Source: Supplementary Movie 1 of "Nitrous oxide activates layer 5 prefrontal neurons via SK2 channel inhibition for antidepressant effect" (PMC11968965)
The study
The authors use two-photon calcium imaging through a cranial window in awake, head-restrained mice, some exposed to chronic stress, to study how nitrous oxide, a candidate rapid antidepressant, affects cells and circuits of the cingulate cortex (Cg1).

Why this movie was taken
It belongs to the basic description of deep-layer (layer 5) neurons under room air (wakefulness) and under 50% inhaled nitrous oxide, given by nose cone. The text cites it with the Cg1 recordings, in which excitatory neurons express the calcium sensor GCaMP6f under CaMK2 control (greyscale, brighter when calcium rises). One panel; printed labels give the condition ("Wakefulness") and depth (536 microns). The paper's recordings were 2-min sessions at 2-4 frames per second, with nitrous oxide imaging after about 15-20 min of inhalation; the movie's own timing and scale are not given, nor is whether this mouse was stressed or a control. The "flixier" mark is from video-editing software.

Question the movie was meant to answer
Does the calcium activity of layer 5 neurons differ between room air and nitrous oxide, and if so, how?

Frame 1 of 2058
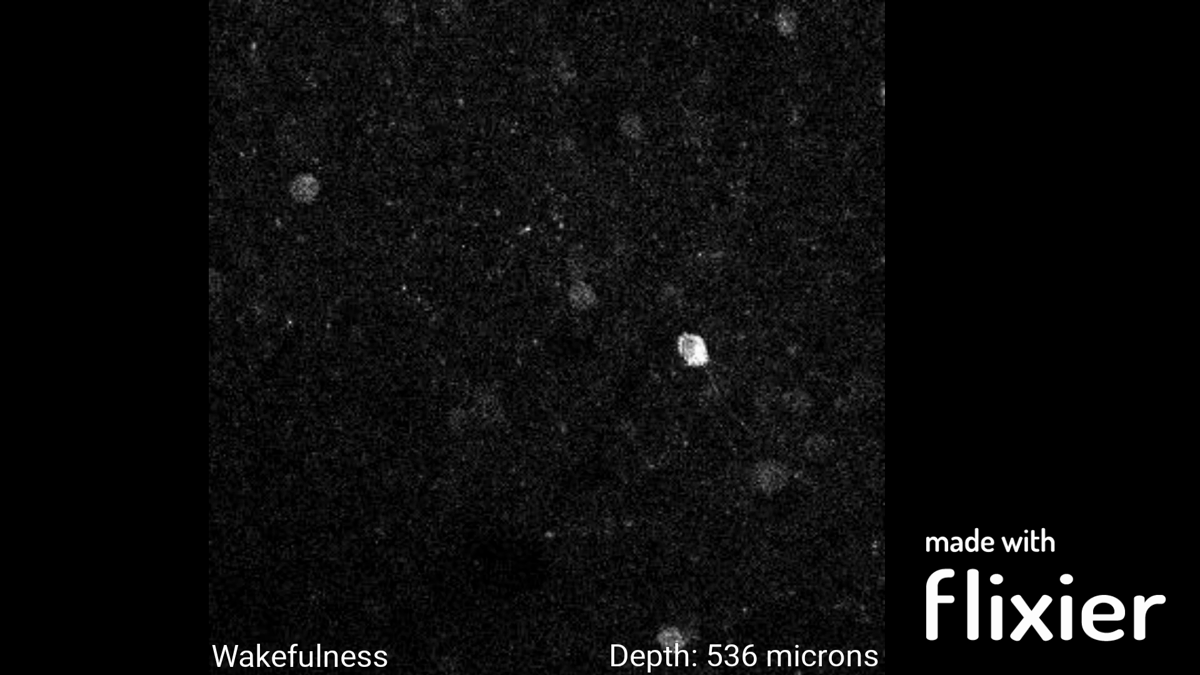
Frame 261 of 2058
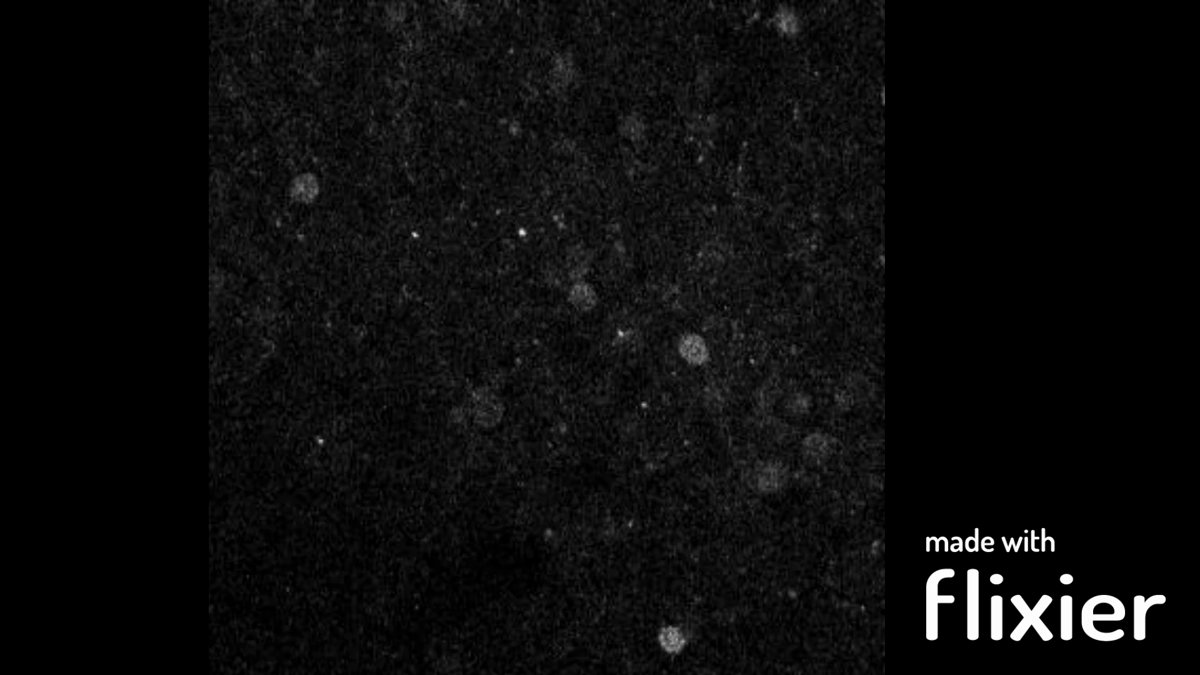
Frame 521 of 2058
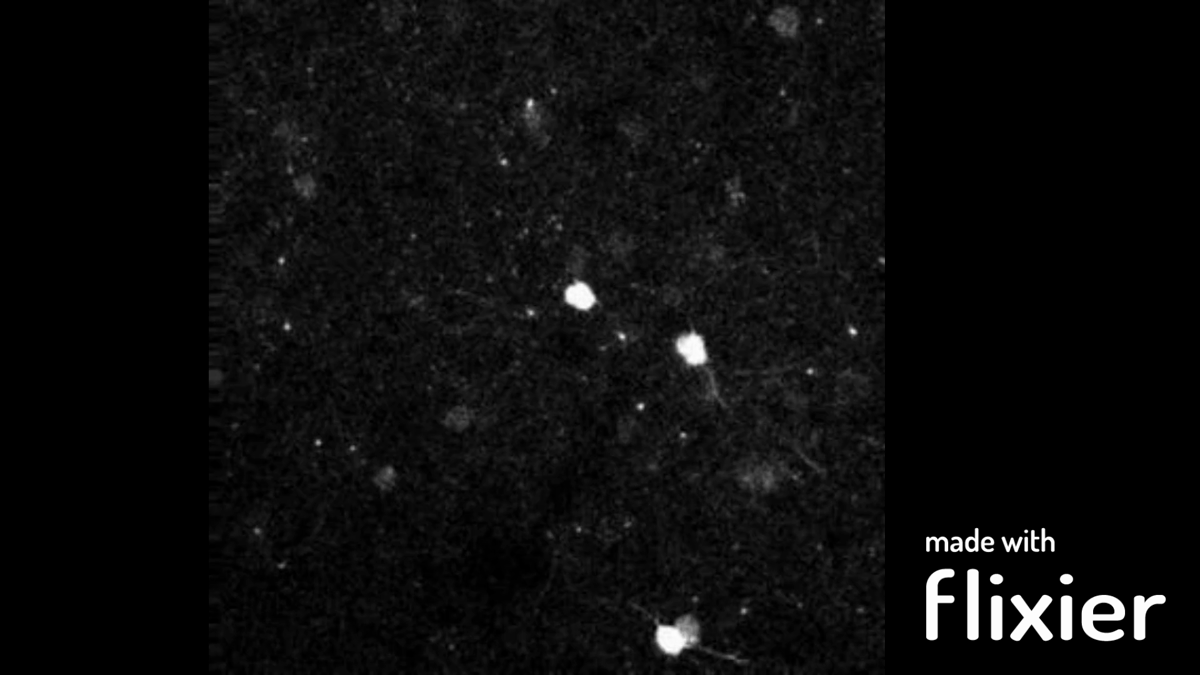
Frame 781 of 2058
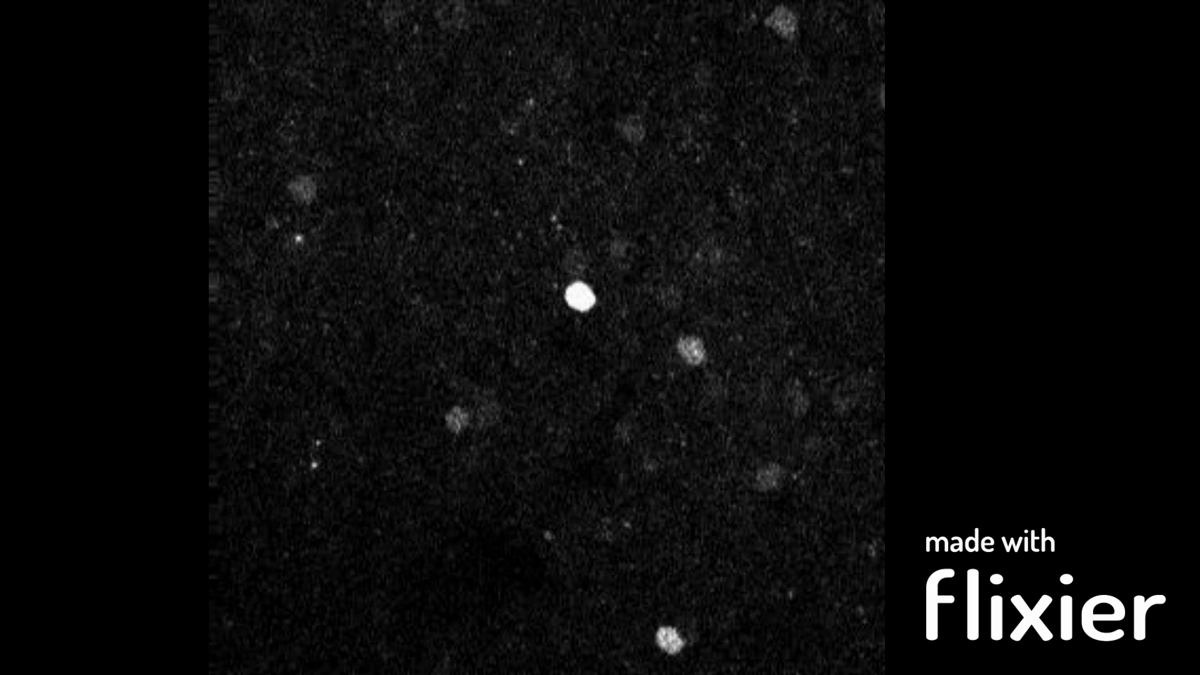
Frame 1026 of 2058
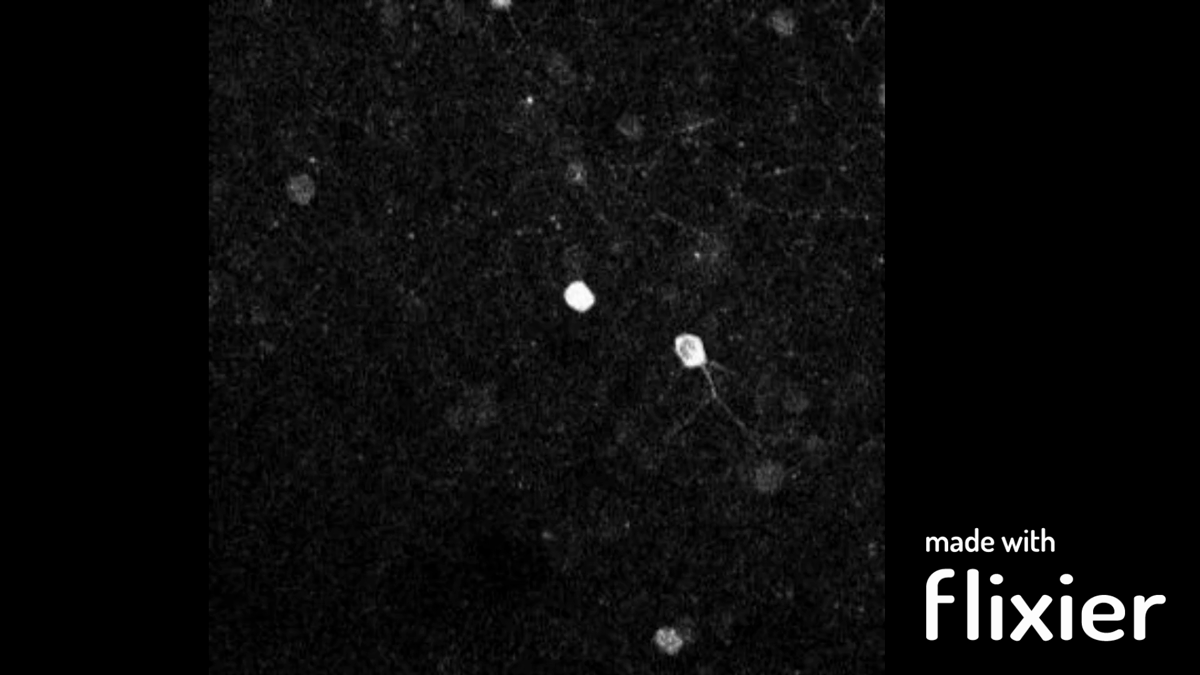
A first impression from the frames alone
Under nitrous oxide, silent layer 5 cells are added while most room-air-active cells keep firing: addition, not replacement. Seen: the multipolar cell, the round soma near it, the star-shaped cell and cluster members are faint or invisible in the room-air sheets, then reach high brightness under nitrous oxide (1031, 1131, 1523, 2021). The cells that dominated room air (central cell, neighbour, left member of the bottom pair) also return to saturation under the gas (1091, 1171, 1281, 1381), although the central cell is dimmer at 1031. Known: ketamine, another NMDA-receptor blocker, has been reported to silence spontaneously active neocortical neurons while activating silent ones. Inference: nitrous oxide may recruit without that full switch, which would point to a partly different circuit action.

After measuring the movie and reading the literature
Laughing gas adds active cells, replacing few
In one recording from one mouse, all nine cell bodies clearly active in room air were active again under laughing gas and about twenty-two quiet ones joined them, which is largely the effect the paper itself reports, though a few dimmer structures became quieter.

Layer 5 excitatory cells in the cingulate cortex were filmed in room air, then under 50% nitrous oxide. The first reader proposed that the gas adds silent cells and spares active ones, unlike ketamine.

First, what could not be tested: there is one field, no air-air repeat at the same interval, no washout and no ketamine in these cells. The contrast with ketamine cannot come from this movie.

The observation itself holds. After alignment the two sections match about as well as two halves of the air recording, and steady spots keep similar brightness. In 32 hand-picked cell bodies, 9 were active in air and 31 under gas; all 9 were active again and 22 were new. Between the halves of the air recording none appeared and two dropped out; from late air to early gas 21 appeared and one dropped out.

That set was chosen partly from activity under the gas, so I repeated the count on spots found only in the quiet air image. Of 85, 11 were active in air and 32 under gas; 10 were in both, 1 only in air, 22 only under gas, and 52 in neither. So the additive pattern survives, but the gas does not rouse most of what is visible. Some structures became quieter: one cell body beside the right-hand cluster halved, and a bright process over a blurred cell body fell about threefold. Loss is rare, not absent.

Whether active cells are kept more often than chance depends on how many silent cells are counted: P = 0.72 in the first set and 0.003 or less in the second. The second is inflated because well-labelled cells are easier to see in both sections. The brightest cells are clipped, so firing rates cannot be compared.

The paper already makes the main point. It reports that the gas rouses hypoactive layer 5 cells, shows paired traces, and finds no such rise with oxygen. It also ran the ketamine comparison the reader suggested: the same cells respond in opposing ways, with little overlap between the groups, and the authors infer different mechanisms. They attribute the gas effect to SK2 channel inhibition plus disinhibition, with activation surviving NMDA-receptor block. The reader's inference agrees with this. The ketamine switch report could not be found in the open collection.

What remains is a kept-versus-lost count in one field. My verdict: a real pattern, already the paper's own result, low novelty.

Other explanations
1) Focus or field shift: against, landmarks match across the cut; a shift of a few microns is not excluded and could affect spot 22 or blurred cells; 5% as main cause.
2) Brighter display or laser: against, steady spots similar, though background is slightly higher; 2%.
3) Ordinary turnover over 15-20 min: the needed air-air repeat does not exist here. Within 2 min of air 0 new and 2 lost; in the paper O2 gives no rise (Supplementary Figs 4a,d, 7a); 5%.
4) A ketamine-like switch: against, 0 of 9 air-active somata and 1 of 11 activity-blind spots were lost; under 3% for this field as a whole. Suppression of a minority is not excluded (spots above; a few negative points in Fig. 3g).
5) Arousal or movement: N2O increased movement in free mice (Supplementary Fig. 2); no behaviour trace here, so it may contribute.

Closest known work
PMC11968965 (source paper, opened): same recording, same recruitment, and the N2O-ketamine comparison in the same cells with the same conclusion of different mechanisms. Left over: a kept-versus-lost count, here from one field only. PMC6946708 (passages read): ketamine in mouse Cg1/M2 raised layer 2/3 pyramidal calcium event rates and suppressed SST cells; different drug and layer. PMC11601843 (preprint of the source, seen in a check, not opened). The ketamine 'switch' report named by the first reader was not found in the open collection (guessed id failed), so it is a lead from memory only.

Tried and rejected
'Nearly every visible cell is recruited' (first version of this report): withdrawn, because the 32 somata were picked partly for N2O activity; the activity-blind set has 52 of 85 silent in both. 'Retention equals chance': withdrawn as a firm statement, since the answer depends on which silent cells are counted (P = 0.72 vs <= 0.003). 'None lost': narrowed after spots 22, 41 and 54 and soma 42 were found to fall. Small spots in general, 163: 5 to 11 air-only, so the method can see losses. Rank correlation 0.63 between air and N2O activity not used, inflated by baseline and clipping. Event rates not used, because plateaus are clipped. Wilcoxon P = 1.7e-6 not used as evidence, for the same selection reason. Real time not quoted; about 240 frames would fit 2 min at 2 Hz (inference).

